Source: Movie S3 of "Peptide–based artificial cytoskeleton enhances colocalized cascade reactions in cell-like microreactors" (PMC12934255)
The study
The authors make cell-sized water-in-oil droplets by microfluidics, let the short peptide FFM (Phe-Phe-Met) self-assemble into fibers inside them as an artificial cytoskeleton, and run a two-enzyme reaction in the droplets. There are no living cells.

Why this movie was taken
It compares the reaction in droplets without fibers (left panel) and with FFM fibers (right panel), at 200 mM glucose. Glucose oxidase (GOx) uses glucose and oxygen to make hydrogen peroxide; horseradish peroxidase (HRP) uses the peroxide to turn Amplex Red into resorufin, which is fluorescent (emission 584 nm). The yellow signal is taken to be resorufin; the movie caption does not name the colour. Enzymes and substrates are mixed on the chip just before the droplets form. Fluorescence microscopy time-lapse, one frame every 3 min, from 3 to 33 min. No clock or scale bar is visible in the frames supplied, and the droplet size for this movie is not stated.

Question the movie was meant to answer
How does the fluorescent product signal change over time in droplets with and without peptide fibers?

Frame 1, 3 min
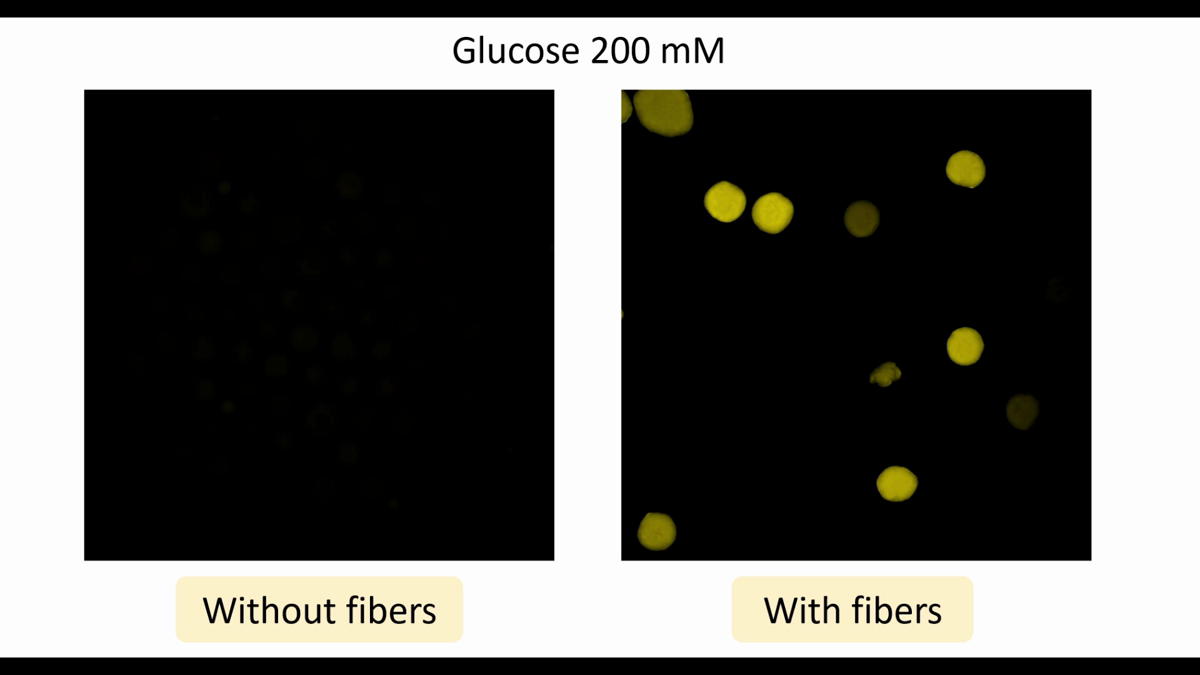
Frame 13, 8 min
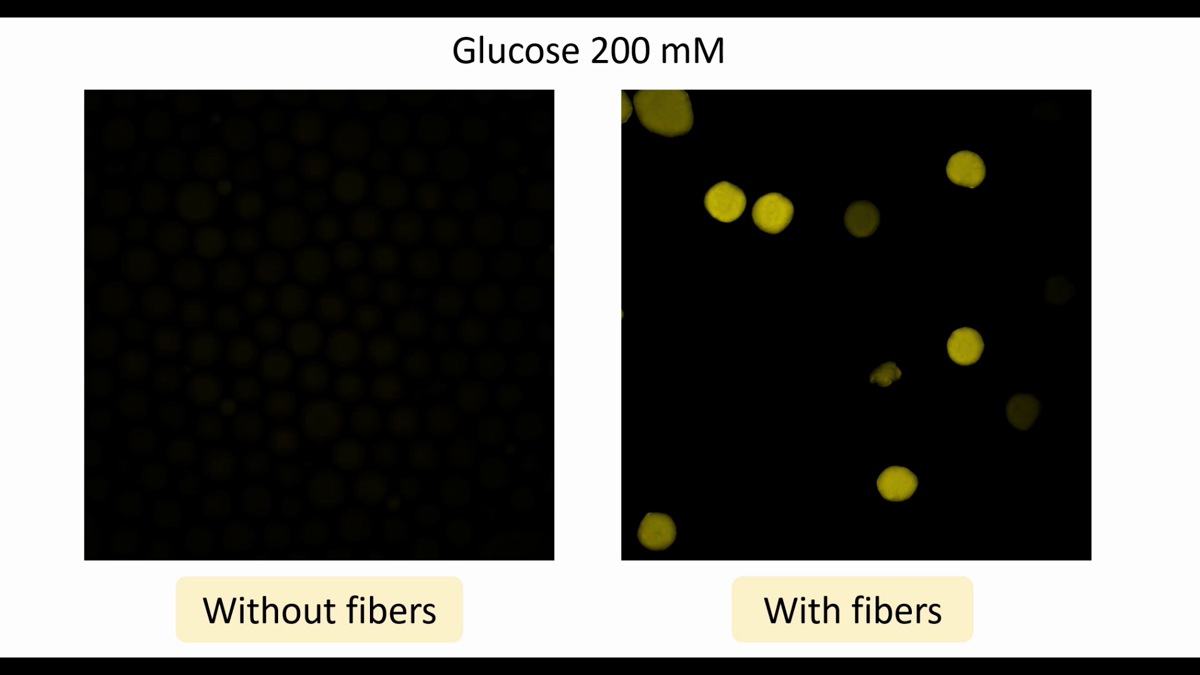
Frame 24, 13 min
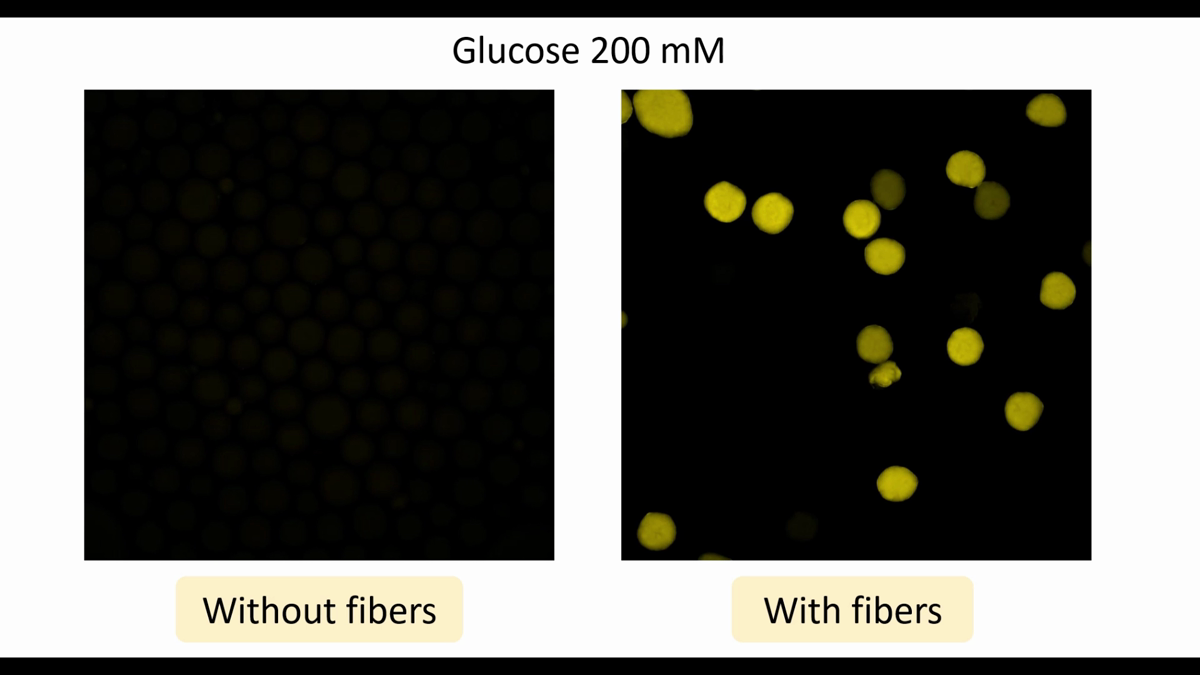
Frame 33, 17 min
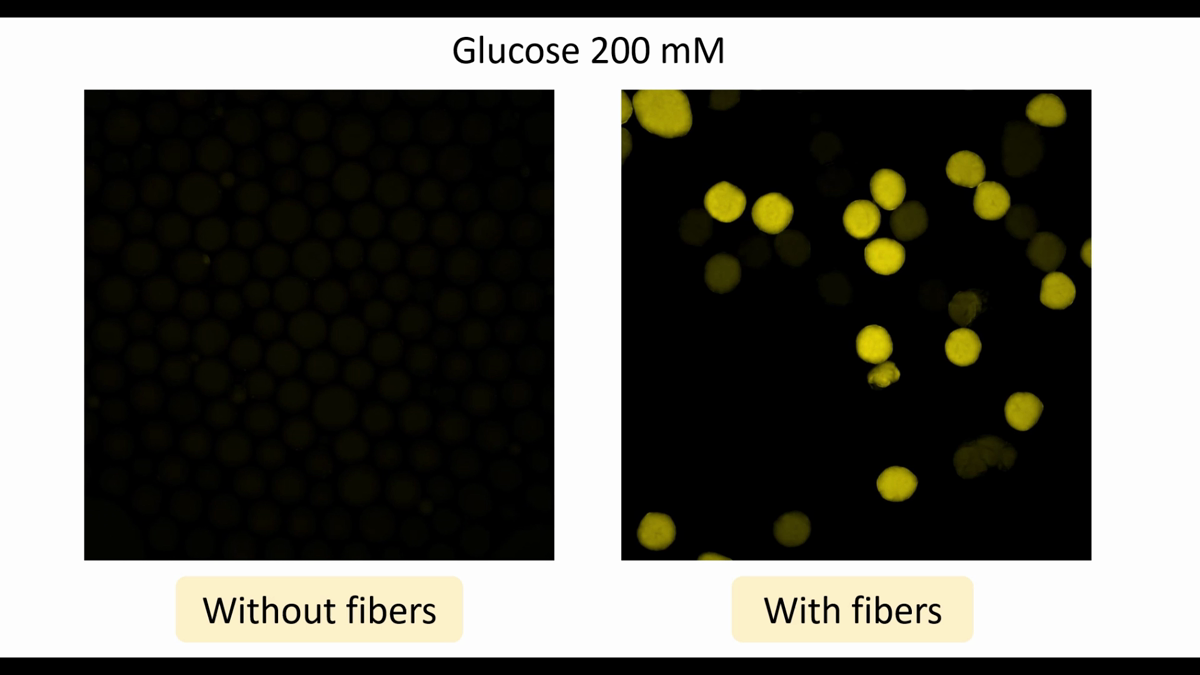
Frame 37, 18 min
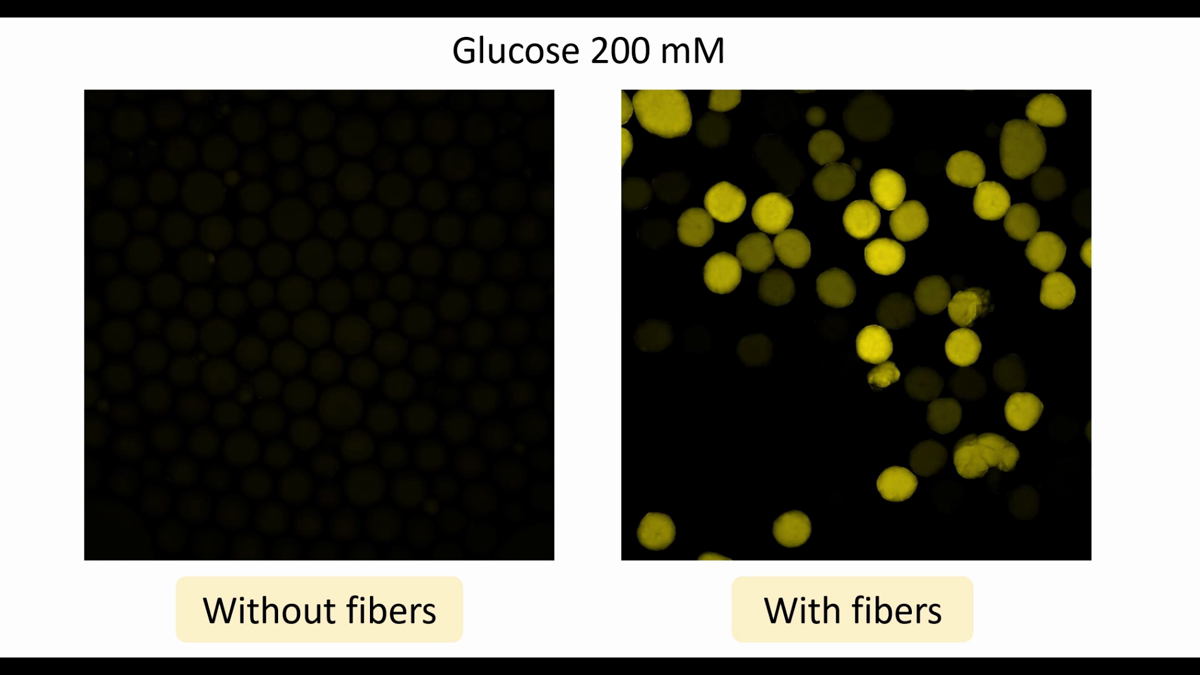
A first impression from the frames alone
Before onset, fiber-containing droplets are darker than fiber-free ones. Seen: positions that later hold bright fiber-containing droplets are near black while the fiber-free pack is already faintly visible. If settings match, fibers first suppress visible product and only later accompany a much larger signal. Inference: methionine of FFM can in principle consume peroxide, so the peptide could act as a sink whose exhaustion releases the reaction. Dye quenching or binding of Amplex Red by peptide, enzymes not yet active, or different background subtraction also fit.

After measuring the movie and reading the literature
Early dark fiber droplets: largely display clipping
Droplets with peptide fibers look blacker than fiber-free ones early in the movie, but the authors' own stills show faint light in fiber droplets that the movies render black, so the blackness is not good evidence that fibers first swallow the reaction product.

Two tests that the claim needs cannot be run here: raw images with known display settings, and a peptide without methionine. What follows is bounded by that.

The droplets carry glucose oxidase and peroxidase and should glow as resorufin builds up. The first reader saw that fiber droplets are black before they light, while fiber-free ones glow faintly, and proposed that methionine in the peptide first soaks up peroxide.

On the screen the contrast is there. Of 106 fiber droplet sites, 90% read zero at frame 1, 82% at frame 24 and 8% at frame 48, while the fiber-free median climbs from 1.5 to 11.5 of 255; by frame 53 no site is at zero. S4 looks alike: 97% of 94 fiber interiors at zero.

But zero here is also the value of the oil, so it may be a floor. In 2 of 2 fields that I could match, the published still shows light that the movie lacks. Fig. S18B is the S4 field, with the same lit droplets, and its other interiors are visible at a level similar by eye to the fiber-free still. Fig. 5B matches frame 1 and adds dim droplets and a lifted background. The plotted averages at 83.3 are equal for the first 9 min.

Evidence against this reading: most unlit droplets in Fig. 5B remain dimmer than the pack in Fig. 5A; rim contrast in S4 is alike in both panels, so only an offset fits; and S18 is labelled 3 min while S4 starts at 5 min. A true deficit at 200 mM therefore stays possible. Clipping is inferred from mismatch, not read from settings.

The methionine sink fails on separate grounds. In buffer with a comparable peptide load and 200 mM glucose, the fiber sample is nearly finished at 30 seconds, ahead of the fiber-free one. Methionine is also expected to react with peroxide far too slowly to compete with peroxidase (from memory, not confirmed). Fibers lower resorufin brightness only modestly.

One thing survives, for the main movie only: 94 of 95 late droplets go from faint to bright within one or two images, however late they start. A steady slow rise crossing a cut-off would not do that. In S4 the 91 late droplets rise more slowly, mostly over two or three images. The source plots only averages, and the cause is untested.

Verdict: the early blackness is mainly a display artefact; suppression of product by fibers is not shown.

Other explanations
1. Methionine as a peroxide sink whose exhaustion releases the reaction: about 0.03. For: a true delay then a fast rise in the main movie. Against: in buffer with 4.15 mg/mL FFM and 200 mM glucose the fiber sample is nearly complete at the first 30 s point, ahead of the fiber-free one. Textbook-scale rates from memory, not confirmed by search: methionine with peroxide about 0.01 per M per s, so about 9 mM gives 1e-4 per s, against nearly 1 per s for about 70 nM peroxidase. Droplets were not tested with a non-oxidizable peptide.
2. Quenching or dye binding by fibers: about 0.05. For: calibration with fibers is about a quarter lower at low dye. Against: not nearly to zero, and lit fiber droplets are very bright.
3. A real early deficit at 200 mM of any cause (slow enzymes after the pH 12 stream, fiber growth, oxygen limits): about 0.3 as a contributor. For: Fig. 5A against 5B by eye. Against: absent by eye and in the plot at 83.3; scaling unknown; denser fiber-free pack adds haze.
4. Resorufin held colorless by reduction when oxygen runs short: about 0.05; known with mitochondrial reductants, no direct evidence here.
5. Droplets arriving later: rejected, bright-field stills at 3 min show droplets in place.

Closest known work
Nearest opened: PMC12934255 (source): same droplets; averages only, fibers speed the reaction. PMC5196434 (passages opened): same enzyme pair; no proximity effect, scaffold enhancement put down to local pH; no peptide, droplets or lag. PMC6007170 (passages opened): resorufin is decolorized by reductants without oxygen and restored by peroxide with peroxidase; in mitochondria, not droplets. Search abstracts only, not opened: PMC6778136 and PMC4735829 (small molecules move between fluorosurfactant droplets), PMC7287683 (glucose oxidase assay in fluorinated-oil droplets). Left as new: nothing for the early darkness; the per-droplet delay in the main movie is not described in the source text that I read, and its cause is untested.

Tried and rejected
Rim brightness in S4 as a gain reference: similar in both panels; gives no support for a gain mismatch and cannot test an offset. Oil gaps as a floor reference: zero early, not decisive. Pure threshold on a steady slow rise as the source of the delay: disfavored in the main movie (step size independent of onset), less clear in S4, where the rise takes 2-3 images or more. First draft said the steep rise was general; narrowed to the main movie. Rate constant search found no usable value.

